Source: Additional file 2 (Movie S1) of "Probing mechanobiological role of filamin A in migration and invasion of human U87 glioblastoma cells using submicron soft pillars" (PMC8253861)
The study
The authors culture human U87 glioma cells on arrays of soft PDMS pillars and compare negative-control (NC) siRNA cells with filamin A knockdown cells. Filamin A is an actin-binding, actin-cross-linking protein. They measure traction force, rigidity sensing, shape, migration and invasion.

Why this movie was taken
It is the NC example for the traction-force measurements; a companion movie shows a knockdown cell. Single greyscale panel, labelled "U87 NC"; no fluorescent marker is stated. The regular grid of dots is the fibronectin-coated pillar array (900 nm diameter, 2 µm high, 1.8 µm centre to centre, bending stiffness 24.2 nN/µm). A cell pulling on a pillar bends its top, so a dot shifted from its grid position reports force; pillars outside the cell serve as the zero-force reference. Live imaging on a DeltaVision microscope at 37 °C, after the cell attached to the pillar tops. Printed clock 00:00 to 03:07 (min:sec), 301 frames, about 0.6 s apart if evenly spaced. Scale bar 15 µm.

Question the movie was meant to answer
How do the control cell and the pillars beneath it behave over about 3 min, and where, if anywhere, are pillars deflected?

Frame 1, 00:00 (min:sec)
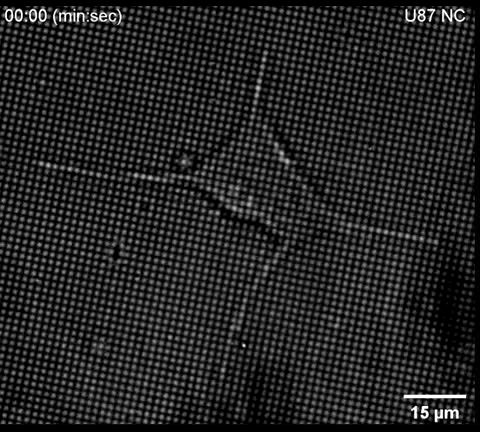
A U87 glioma cell holds itself spread on fibronectin-coated pillars through integrin adhesions, which in other cells couple the substrate to contractile actomyosin. Myosin II pulls on actin bundles, and filamin A cross-links the filaments and binds integrin tails, helping transmit that tension. Each pillar acts as a spring: a 0.5 µm shift of its top would mean about 12 nN. This control cell, with filamin A presumably intact, sets the baseline for the knockdown.

The cell has already polarised into several arms, thin, straight processes some 15–35 µm long that run outward from a flat central body. Between the arms, the cell margin pulls inward. Along the middle of one long concave edge the outermost pillar tops sit about 0.4–0.6 µm toward the body, leaving a dark gap just outside. Along the opposite edge they sit about 0.2–0.4 µm inward over more than 20 µm, including a shorter stretch of bright, merged-looking dots. A third edge, between the upper arm and the far side arm, pulls its outermost pillars in by about 0.2 µm. Opposing inward pulls are what a contracting cell in force balance should produce. The next row outside has hardly shifted and the lattice under most of the body is nearly regular, so force is concentrated on the outermost row. Refraction at the cell edge could exaggerate the shifts, and one frame cannot show whether the pull is steady or fluctuating.

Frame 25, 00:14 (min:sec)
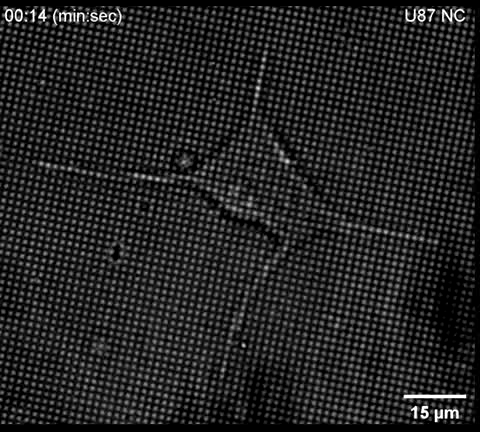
The cell holds a steady, nearly isometric pull over these 14 s. The same pillars stay crowded toward the body along its long concave edge, with the gap still open outside them, and the merged dots on the opposite edge also stay put. No pillar visibly springs back, so no adhesion under clear load appears to have let go. Myosin II is probably still cycling on the actin bundles, with integrin adhesions and the elastic pillars balancing its pull. The slightly crisper gap now comes with a sharper image everywhere, so it is not evidence of rising force.

The arms keep their length and straightness, which is unsurprising because cell edges usually advance or retract over minutes. Pillar shifts below about 0.1–0.2 µm, or roughly 2–5 nN, could escape the eye. Persistence makes brief twitching a poor explanation for the deflections, but it does not rule out refraction, since a stationary edge would distort the dots equally steadily.

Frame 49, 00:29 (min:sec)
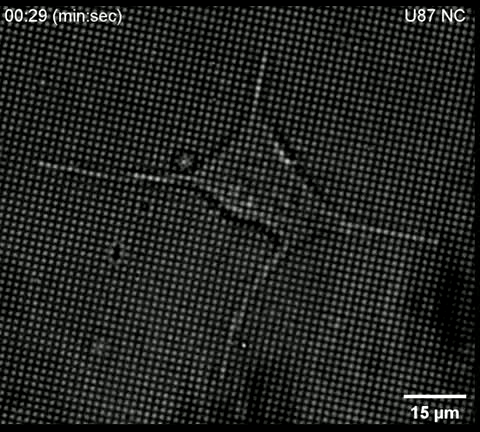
The cell keeps the same pull on its pillars for a second 15 s stretch, so its force balance has now held for about half a minute. The crowded dots and the gap along the long concave edge stay put, as do the merged dots on the opposite edge. The arms neither lengthen, slacken nor pull back.

A hold this long suggests that the loaded adhesions are stable. If integrin–actin links were loading and failing together, as motor-clutch models predict for some soft substrates, pillars should creep inward and then snap back, and none visibly does. Single bonds probably still turn over within each adhesion while their neighbours carry the load, and actin cross-linkers, perhaps including filamin A, may help share it.

In other cells, spreading edges test rigidity by pinching neighbouring pillars for tens of seconds, often by only about 0.1 µm. Such pulses could be happening here unseen.

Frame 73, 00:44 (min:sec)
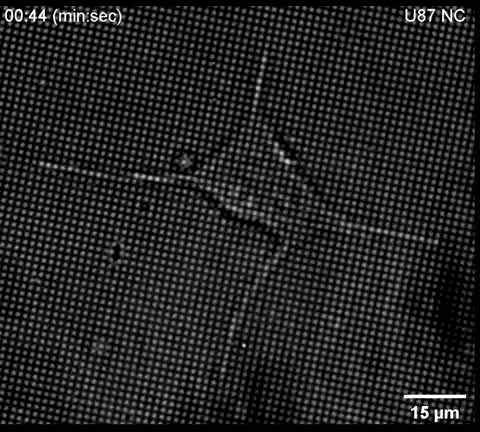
The cell's force balance now extends to about 44 s without a visible change. The crowded pillars on the long concave edge and the merged-looking ones opposite hold their places, no pillar snaps back, and the arms stay anchored and straight. Within what can be resolved, contraction and adhesion are matched, with no sign of the cell starting to move.

The cell's shape suggests how it holds this load. Its margin curves inward between arms, and in other adherent cells such arcs form where contractile actin bundles along the edge and tension in the cell cortex pull inward between firm anchors. That would fit pillars being drawn toward the body along the arcs, although actin is not labelled here. The arms would be the obvious anchors, yet pillars beneath them are displaced by less than about 0.05 µm on average, either along or across the arm, or about 1 nN each. The cell therefore puts most of its measurable pull on the outermost pillars of the arcs themselves, and any share borne by the arms must be small or spread over many pillars.

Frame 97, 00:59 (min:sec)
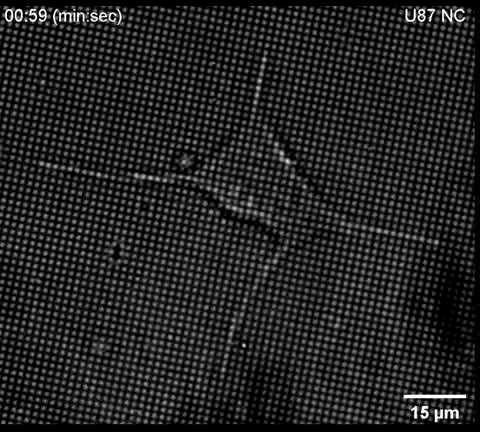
The cell keeps its pull for another 15 s without a visible change, so its force balance has now held for about a minute. The pillars along the long concave edge stay drawn toward the body, the merged ones opposite do not separate, and the arms stay straight and attached. Slight differences in how dark the gap looks are no larger than the frame-to-frame flicker, so they do not show a change in load.

A minute of steady load probably has to be actively maintained. In purified actin networks, individual cross-linkers such as filamin and alpha-actinin unbind within seconds or so, letting the network flow and shed stress. If that turnover occurs here, myosin II must keep re-tensioning the bundles as fast as they relax, while the bent pillars store the elastic energy. Filamin A's share of that work cannot be read from this control cell alone; the knockdown comparison is needed.

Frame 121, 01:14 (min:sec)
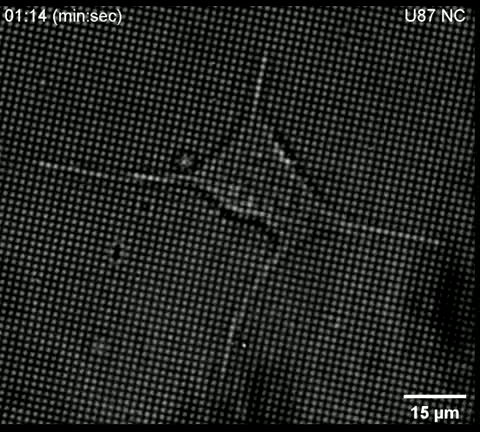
The cell keeps its overall force balance through 1 min 14 s, but one edge is slowly remodelling near the root of the upper arm. A pillar just outside the margin there darkens while one at the arm's root brightens, so the dark gap of the shorter edge begins to lengthen toward the arm. The cell margin may be thickening or drawing tighter at this corner. The pillars along the long concave edge stay drawn in, and no arm lets go. This is still short compared with focal adhesions in other cells, which often last many minutes, so loaded adhesions that survive this long are expected.

The pillar geometry helps judge how large the pull is. Neighbouring tops have about 0.9 µm of free space between them, so a pair truly brought into contact would differ in deflection by about 0.9 µm, or roughly 22 nN. The merged-looking tops of the shorter edge are each displaced only about 0.25–0.35 µm, or 6–9 nN, and their centres remain about 1.4–1.6 µm apart. They are therefore not touching; blur and brightness join them by eye.

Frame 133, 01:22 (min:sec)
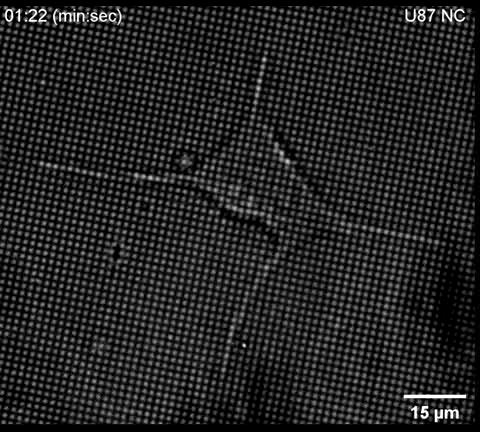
The cell keeps its force balance through another 8 s with no visible change: the pillars along the long concave edge stay drawn toward the body, the merged ones opposite stay together, and all the arms remain straight and attached.

Even this short interval says something about slipping. A pillar freed by a failed adhesion should recoil almost at once, whereas the cell could re-bend it only as fast as actin and myosin draw it in. In other cells actin often flows inward at tens of nanometres per second, so regaining a 0.5 µm deflection would probably take 10 s or more. A large slip here should therefore have left a pillar visibly out of place, and none is. Losses of a few nanonewtons, shared among neighbouring integrin bonds, could still pass unseen.

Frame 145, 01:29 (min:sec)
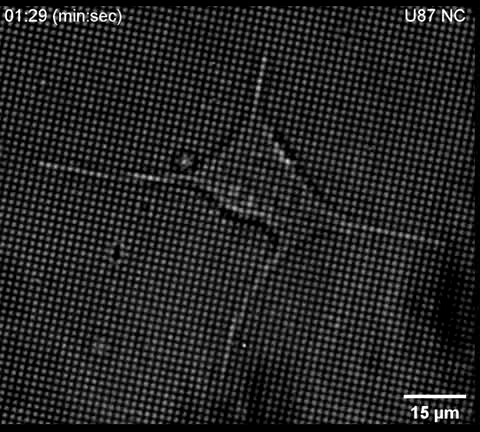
The cell keeps its force balance for another 7 s, to about a minute and a half. The pillars along the long concave edge stay drawn toward the body, the bright merged ones opposite hold together, and the arms remain straight and attached. No pillar visibly jumps and recovers within the interval, so large, brief slips are unlikely here.

Load sharing probably explains how short-lived bonds can give such a steady hold. In single-molecule work, α5β1 integrin–fibronectin bonds behave as catch bonds, surviving longest, for seconds, at roughly 10–30 pN. If similar bonds act here, a pillar bent by 0.5 µm, carrying about 12 nN, would need several hundred to about a thousand of them at once. Individual bonds would then have turned over many times since the start, each loss shifting the pillar top by only about a nanometre, far too little to see.

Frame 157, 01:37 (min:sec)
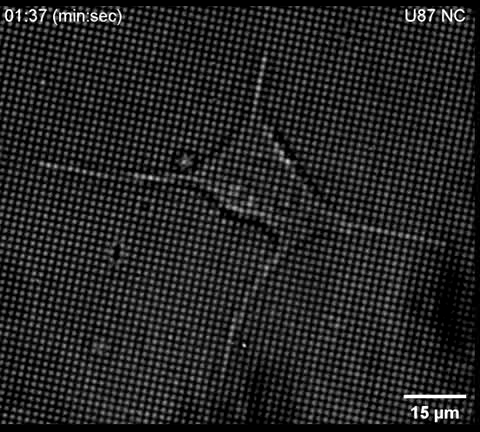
The cell keeps its pull on the margins through 1 min 37 s while the side arm near the shaded part of the array appears to extend by one pillar. The pillar just beyond its tip, dimmer than its neighbours at the start, has brightened gradually and now shines almost like those beneath the arm, whereas other pillars around it have not. Thin cytoplasm has probably advanced over it, about 1.8 µm in well under a minute and a half, as actin assembly would drive. Local thickening of membrane already there could look the same.

Adhesion area puts a check on the force estimates. Each pillar top offers only about 0.64 µm², and focal adhesions in other cells often carry around 5 nN/µm². A fully covered top would then bear roughly 3–4 nN, a shift of about 0.15 µm. Most clearly shifted tops on the shorter edge read 0.2–0.35 µm, or 5–9 nN, and the strongest on the concave edge 0.5–0.6 µm, or 12–14 nN. The edges therefore either pull unusually hard for their contact area, perhaps also gripping pillar sides, or refraction exaggerates the shift.

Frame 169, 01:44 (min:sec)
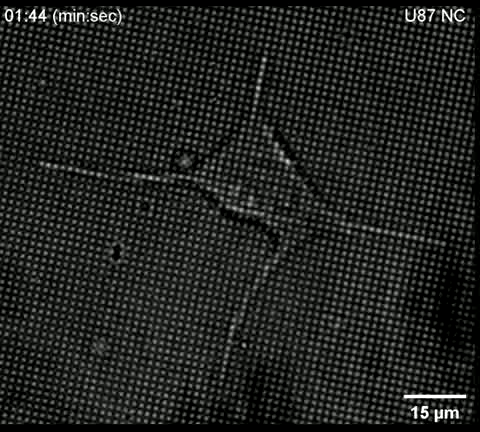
The cell holds its margins through 1 min 44 s and consolidates the new end of the side arm near the shaded part of the array. The pillar it has reached keeps brightening, while the former tip pillar has faded from its earlier peak, as if cytoplasm were moving outward along the row. The pillars along the long concave edge stay drawn toward the body, those opposite stay displaced, and no arm lets go. Contrast shifts unevenly across the array here, so crisper gaps alone do not show a stronger pull.

The cell body's lack of travel is also informative, though weakly. Glioma cells in other cultures often crawl at roughly 10–30 µm per hour, which would be about 0.3–0.9 µm since the start, at most half a pillar spacing. A slow crawl could therefore go unnoticed. The arm tip has advanced faster than that, yet the body has not followed. Its arms point in roughly opposing directions and none gives way, so extension of one arm is not yet turned into movement; that would probably require another arm's adhesions to weaken.

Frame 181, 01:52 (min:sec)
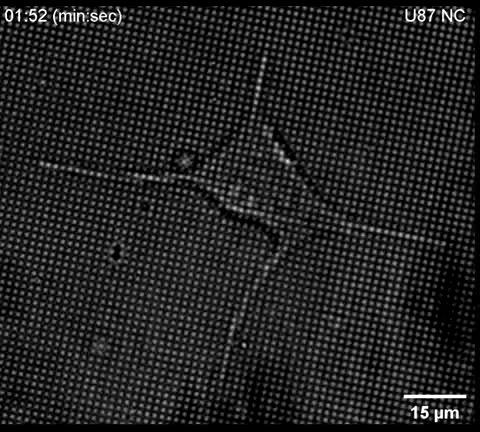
The cell keeps its overall force balance through 1 min 52 s, with a small rise in pull near the root of the upper arm. One pillar there now sits about 0.27 µm toward the body, roughly 0.1 µm or 2 nN more than at 1 min 14 s, and the shorter edge's dark gap has lengthened beside it. The cell may be recruiting adhesions or tightening its edge bundle at that corner, although brightening of the same pillar could bias its apparent position. The long concave edge stays drawn in and no arm detaches.

The cell does not load its margin evenly. The middle of the concave edge pulls hardest, its opposite about half as hard, and the edge between the upper arm and the far side arm displaces its outermost pillars by about 0.2–0.25 µm, or 5–6 nN. The arc beside the lower arm is weakest, at under 0.2 µm. The stronger edges probably carry thicker contractile bundles or larger adhesions, as reinforced edges do in other cells, where tension promotes adhesion growth and actin bundling. A thicker cell edge that refracts more light could produce part of the difference, and without an actin or adhesion marker the two cannot be separated.

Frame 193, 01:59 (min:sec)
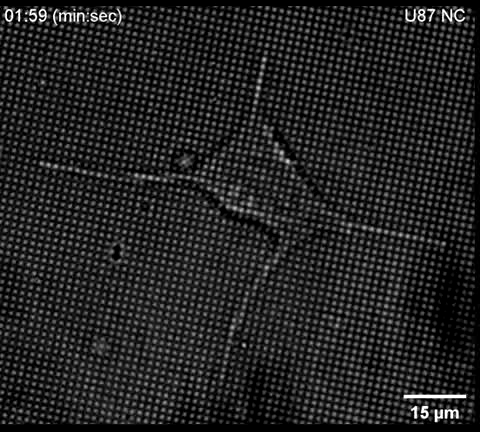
The cell keeps its pull through 1 min 59 s while the base of the side arm near the shaded array begins to narrow. A pillar in the row beside the arm's base dims and those in the arm's own row brighten, as though cytoplasm were withdrawing from the flank and gathering on one row. At the far end of the same arm, the newly reached pillar is now as bright as the arm itself. The pillars along the long concave edge stay drawn toward the body and those opposite stay displaced.

Two minutes is long enough to say something about how contraction is controlled. In U2OS cells, RhoA and myosin II can switch on in local contraction pulses [PMC7710677], and a strong pulse could draw pillars in and then let them return. No such cycle appears here: the strongest pillars of the concave edge average about 0.4–0.5 µm of displacement throughout. RhoA signalling is therefore probably fairly constant along these edges. Weak pulses, or pulses smoothed out by stable actin bundles, could still be present below about 0.1 µm.

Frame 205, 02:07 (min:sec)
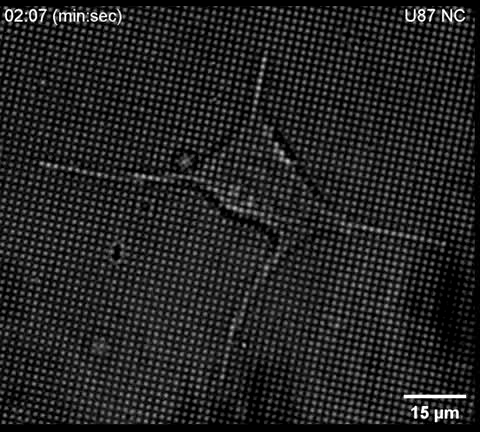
The cell keeps its margins loaded through 2 min 7 s while two arm bases remodel. The base of the side arm near the shaded array goes on narrowing onto one row. At the root of the lower arm, the pillars on the side facing the concave edge's gap brighten as those on the other side dim, so the root is shifting sideways and losing its bend. Tension along the arm could pull it straight, or adhesions could zip up along the nearest lattice column. The long concave edge and the edge opposite stay displaced.

The cell also brightens some dots just inside the concave edge, and these hold their places. Organelles carried on microtubules in other cells often move at around 1 µm/s, which would have taken them several pillar spacings in this interval. The bright dots are therefore probably not cargo in transit, but pillars seen through thicker cytoplasm that focuses light, although stationary organelles could contribute. Brightness then reports where cytoplasm lies more than force, and displacement of the pillar tops is the more direct sign of pull.

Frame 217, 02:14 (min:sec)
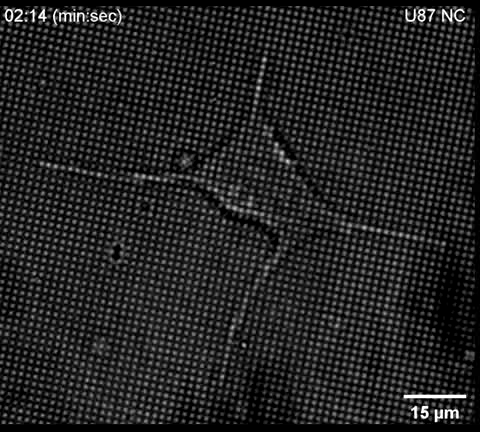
The cell holds its margins through 2 min 14 s as the side arm near the shaded array gathers more tightly onto a single row of pillars: the row it occupies keeps brightening at the base, and the flanking pillar is now dimmer than the surrounding lattice. The long concave edge and the edge opposite stay displaced, and no arm detaches. A small object drifts in at the field edge, well clear of the arms, and no nearby pillar responds.

The arms thus seem to read the array's geometry. The two long side arms and the upper one run largely along single rows of the lattice, while the lower arm crosses rows obliquely before nearly lining up farther out. Contraction of an arm's base onto one row shows the preference being acted out as well as inherited from earlier spreading. Other cells on pillars often extend along rows, probably because adhesions form only on the tops and the shortest bridge is to the nearest neighbour. Row guidance alone could therefore keep an arm straight, without strong tension along it, which would fit the negligible displacement of pillars beneath the arms.

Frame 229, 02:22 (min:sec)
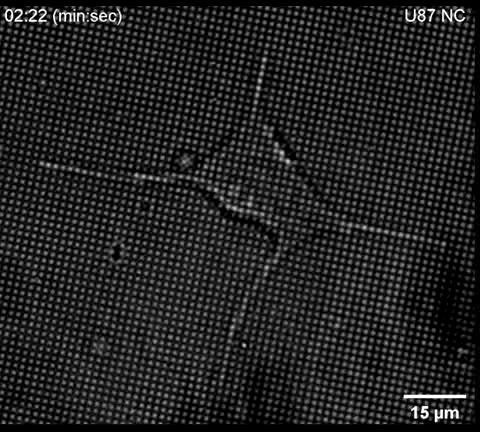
The cell keeps its margins loaded through 2 min 22 s while the root of the lower arm keeps shifting toward the concave edge's gap: the pillar at the corner, dark at the start, now shines brighter than the surrounding lattice. That pillar also sits about 0.2 µm from rest, slightly less than earlier, so the cell is covering it without pulling it harder. The long concave edge, the edge opposite and the arms otherwise hold. The drifting object moves about 2 µm farther into the field without any pillar near the cell responding.

Holding without shortening probably suits slow motors. In purified systems, non-muscle myosin IIB stays bound to actin for much of its cycle, and longer under load, so it can sustain tension at low ATP cost; IIA cycles faster. Glioma cells in other studies express both isoforms, but this unlabelled movie cannot say which carries the load here. At roughly 2 pN per head, a typical pull of about 7 nN on one displaced pillar would need some 3,500 attached heads acting in parallel, so whole bundles of filaments would have to share it.

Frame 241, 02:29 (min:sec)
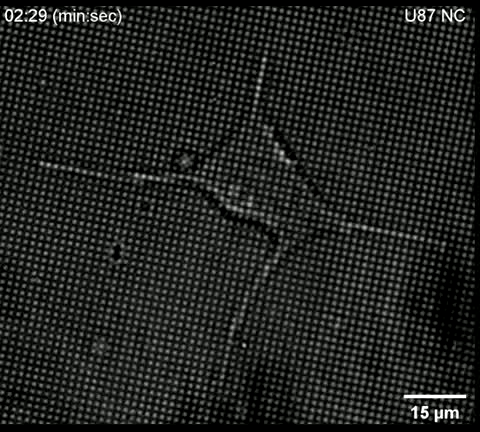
The cell keeps its margins loaded through 2 min 29 s, and the side arm near the shaded array now appears to broaden at its new tip, where a second pillar in the next row has become brighter than the lattice around it. The tip may be feeling sideways after reaching the end of its advance. The pillars along the long concave edge and opposite stay displaced. The drifting object dims without the cell or nearby pillars responding, so it is probably loose debris.

The ends of the arms do not behave alike. The far side arm and the upper arm still end at the same pillars as at the start. The arm near the shaded array has gained one spacing, about 1.8 µm, spread over roughly a minute, and then stopped. In other cells, Rac- and Arp2/3-driven lamellipodia often advance at one to several µm/min, so this brief episode falls within that range, although it was confined to a narrow tip. Actin assembly elsewhere is probably balanced by retrograde flow or simply low. A very thin membrane sheet or filopodium could still extend unseen, because only the pillar contrast reveals the cell here.

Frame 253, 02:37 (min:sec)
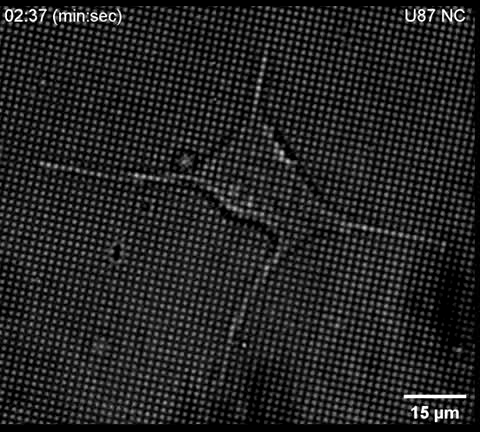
The cell keeps its margins loaded through 2 min 37 s with little further change. The pillars along the long concave edge and opposite stay displaced, and all the arms remain attached. The side arm near the shaded part of the array holds the pillar it reached earlier, without advancing farther. The drifting object is visible again near its former place, and no pillar responds to it.

Steady tension could itself help keep the edges this quiet. In purified actin–filamin networks, strain makes filamin A bind integrin tails better and release FilGAP, which switches off Rac. If filamin A is held under load at these margins, it could strengthen adhesion while the freed FilGAP limits Rac-driven protrusion. The contrast within this cell would fit: its loaded edges have not protruded, whereas the one tip that advanced lies along an arm whose pillars carry hardly any measurable force. That link is a guess, as low Rac activity at the edges for any other reason would look the same here.

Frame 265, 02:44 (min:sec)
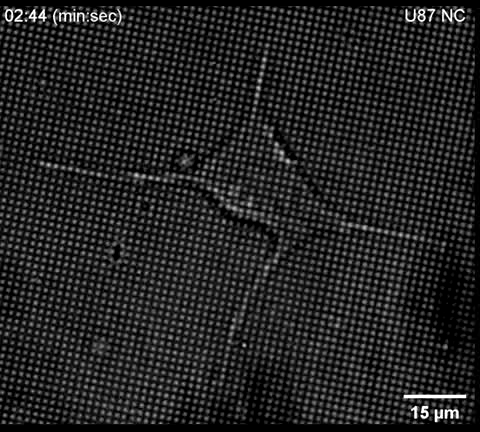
The cell keeps its margins loaded through 2 min 44 s. The pillars along the long concave edge stay drawn toward the body, the bright ones opposite stay displaced, and all the arms remain attached. The same drifting speck moves on beside the shaded part of the array, clear of the cell, and no pillar responds to it.

Such stillness raises the question of a passive explanation for the crowded pillars. Soft PDMS tops brought into contact can stick to each other, so a cell could pull them together and then no longer need myosin II to hold them there. That is unlikely here. Stubby pillars like these resist sticking fairly well, and the closest clearly resolved tops remain about 1.3 µm or more apart, centre to centre, which leaves several tenths of a micrometre of space between tops 0.9 µm wide. Bent pillars that do not touch should spring back unless something continues to pull. Relaxing myosin and watching for recoil would test whether that something is contraction.

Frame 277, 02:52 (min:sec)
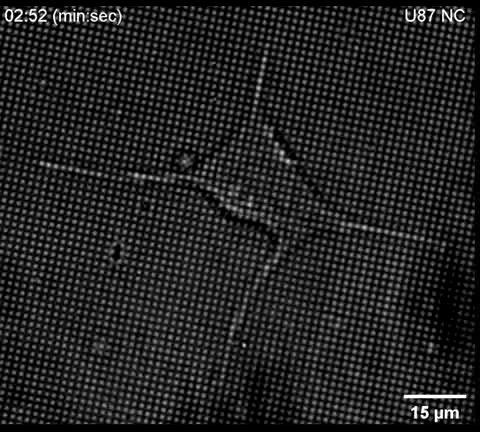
The cell keeps its margins loaded through 2 min 52 s, while the root of the lower arm continues to straighten, its corner pillar brightening again. The pillars along the long concave edge and opposite stay displaced, and no arm lets go. The drifting speck travels about 3.5 µm farther with no pillar following it, so it is probably loose debris.

The cell's steady hold may partly reflect how stiff the array feels. A standard conversion from bending stiffness gives an effective modulus of nearly 40 kPa, far above normal brain, which usually measures around 1 kPa or less. In U251 glioma cells on gels, rearward actin flow is slowest between about 20 and 100 kPa [PMC5458120], where the motor-clutch model places the best match between motors and adhesions. If U87 cells behave similarly, this array lies near that match, and cycles of loading and failing on softer substrates would not be expected. The absence of snap-back is therefore a weak test of that model, though it fits it.

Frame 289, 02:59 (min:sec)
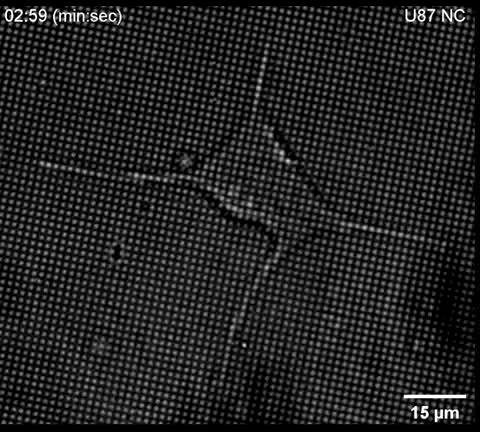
The cell keeps its margins loaded through 2 min 59 s, and the lower arm's root has moved further onto one lattice column: the pillars of that column brighten together while their neighbour on the far side dims. The long concave edge and the edge opposite stay displaced. The drifting speck moves another 3–4 µm with no pillar following it.

The force balance can be checked against the pillars. Fluid drag on so slow a cell is negligible beside nanonewtons, so all its tractions must sum to nearly zero. The concave edge's displaced pillars pull with a net force of roughly 160 nN toward the body, and the opposite edge returns about two-thirds of it, over a similar length with smaller shifts on each pillar. The edge between the upper arm and the far side arm adds about 45 nN in a third direction. Some 60 nN remains unaccounted for. Many shifts too small to detect beneath the body could supply it, or refraction could inflate the concave edge. The arms are poor candidates, since the pillars under them are displaced by less than about 0.05 µm on average.

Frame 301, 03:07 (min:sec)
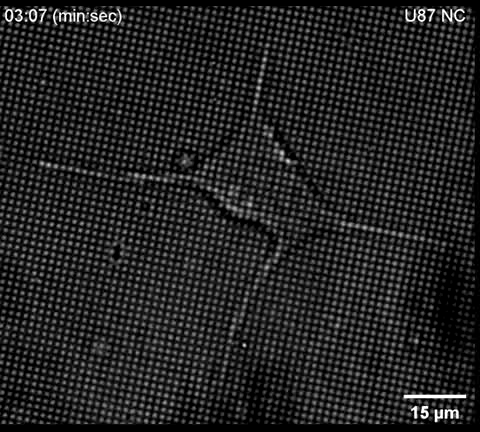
The cell ends the movie with nearly the same force pattern it began with about three minutes earlier. The pillars along the long concave edge still crowd toward the body by about 0.3–0.6 µm, those opposite by 0.2–0.35 µm, and all the arms remain attached. In the last seconds the lower arm's root brightens further along its new column, so the cell is still reshaping slowly beneath a constant load.

Three minutes is long compared with how fast cellular tension can relax. In other cells, stress fibres cut by a laser recoil over seconds to tens of seconds, so a lasting loss of contraction should have let the pillars straighten well within this movie. Myosin II therefore probably kept pulling throughout, with adhesions strong enough to bear it. Refraction remains a possible contributor: around a particle or flaw in the array well away from the cell, dots are also shifted by about 0.4 µm. Filamin A's contribution still rests on comparison with knockdown cells.

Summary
A U87 glioma cell spread in four arms on fibronectin-coated pillars holds a nearly constant pull from 00:00 to 03:07. Myosin II probably tensions actin bundles along the inward-curving margins, integrin adhesions pass that tension to the pillar tops, and the bent pillars push back. Filamin A presumably cross-links this network, although neither it nor actin is labelled. Three of the four margins clearly draw their outermost row of pillars inward, and no pillar visibly recoils.

Beneath this steady load the cell slowly remodels. Near the upper arm's root, the shorter edge's gap lengthens from about 01:00 to 01:50, and a pillar there moves about 0.1 µm farther inward. The side arm near the shaded array appears to extend by one pillar (about 1.8 µm) between about 00:52 and 02:00, and its base narrows onto one row from 01:52 to 02:22. The lower arm's root shifts sideways and straightens onto one lattice column, mostly after 01:15. These changes are read from pillar brightness, which probably reports where cytoplasm lies.

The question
The cell body stays in place for about 3 min while its arms make small adjustments. Pillars are deflected inward in the outermost row: 0.3–0.6 µm (about 7–14 nN) along most of the long concave edge, 0.2–0.35 µm (5–9 nN) along more than 20 µm of the opposite edge, and about 0.2–0.25 µm between the upper arm and the far side arm. The fourth edge shows under 0.2 µm. Pillars under most of the body, under the arms (below about 0.05 µm on average) and outside the cell look close to rest. The strongest pillars fluctuate no more than background ones, whereas those under the knockdown cell in the companion movie shift visibly more over a few seconds. That is one cell of each kind, possibly at different stages of spreading, so it does not establish an effect of filamin A. Refraction at the cell margin could still inflate the shifts.

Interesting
1. The cell reshapes its arms while its total pull hardly changes. Turnover at the arms may be separate from the loaded edge bundles. Confidence is fairly good for the brightness changes, lower for what moved. Membrane, actin and paxillin labels with force maps would test it.

2. The cell concentrates force on its concave edges and puts almost none on its arms. Edge bundles may pull chiefly on adhesions along the arcs. Confidence is good for the pattern, moderate for the absolute forces because of refraction. Myosin and actin imaging with fluorescent pillar tops, then relaxation with blebbistatin, would separate contraction from optics.

3. The arms favour lattice rows, and two arm bases move onto a single row or column during the movie. Adhesion confined to pillar tops may guide them, so straightness need not mean tension. Confidence is moderate for the alignment, low for the cause. Arm angles could be compared across many cells, rotated lattices and flat fibronectin, and cutting an arm by laser would test its tension.

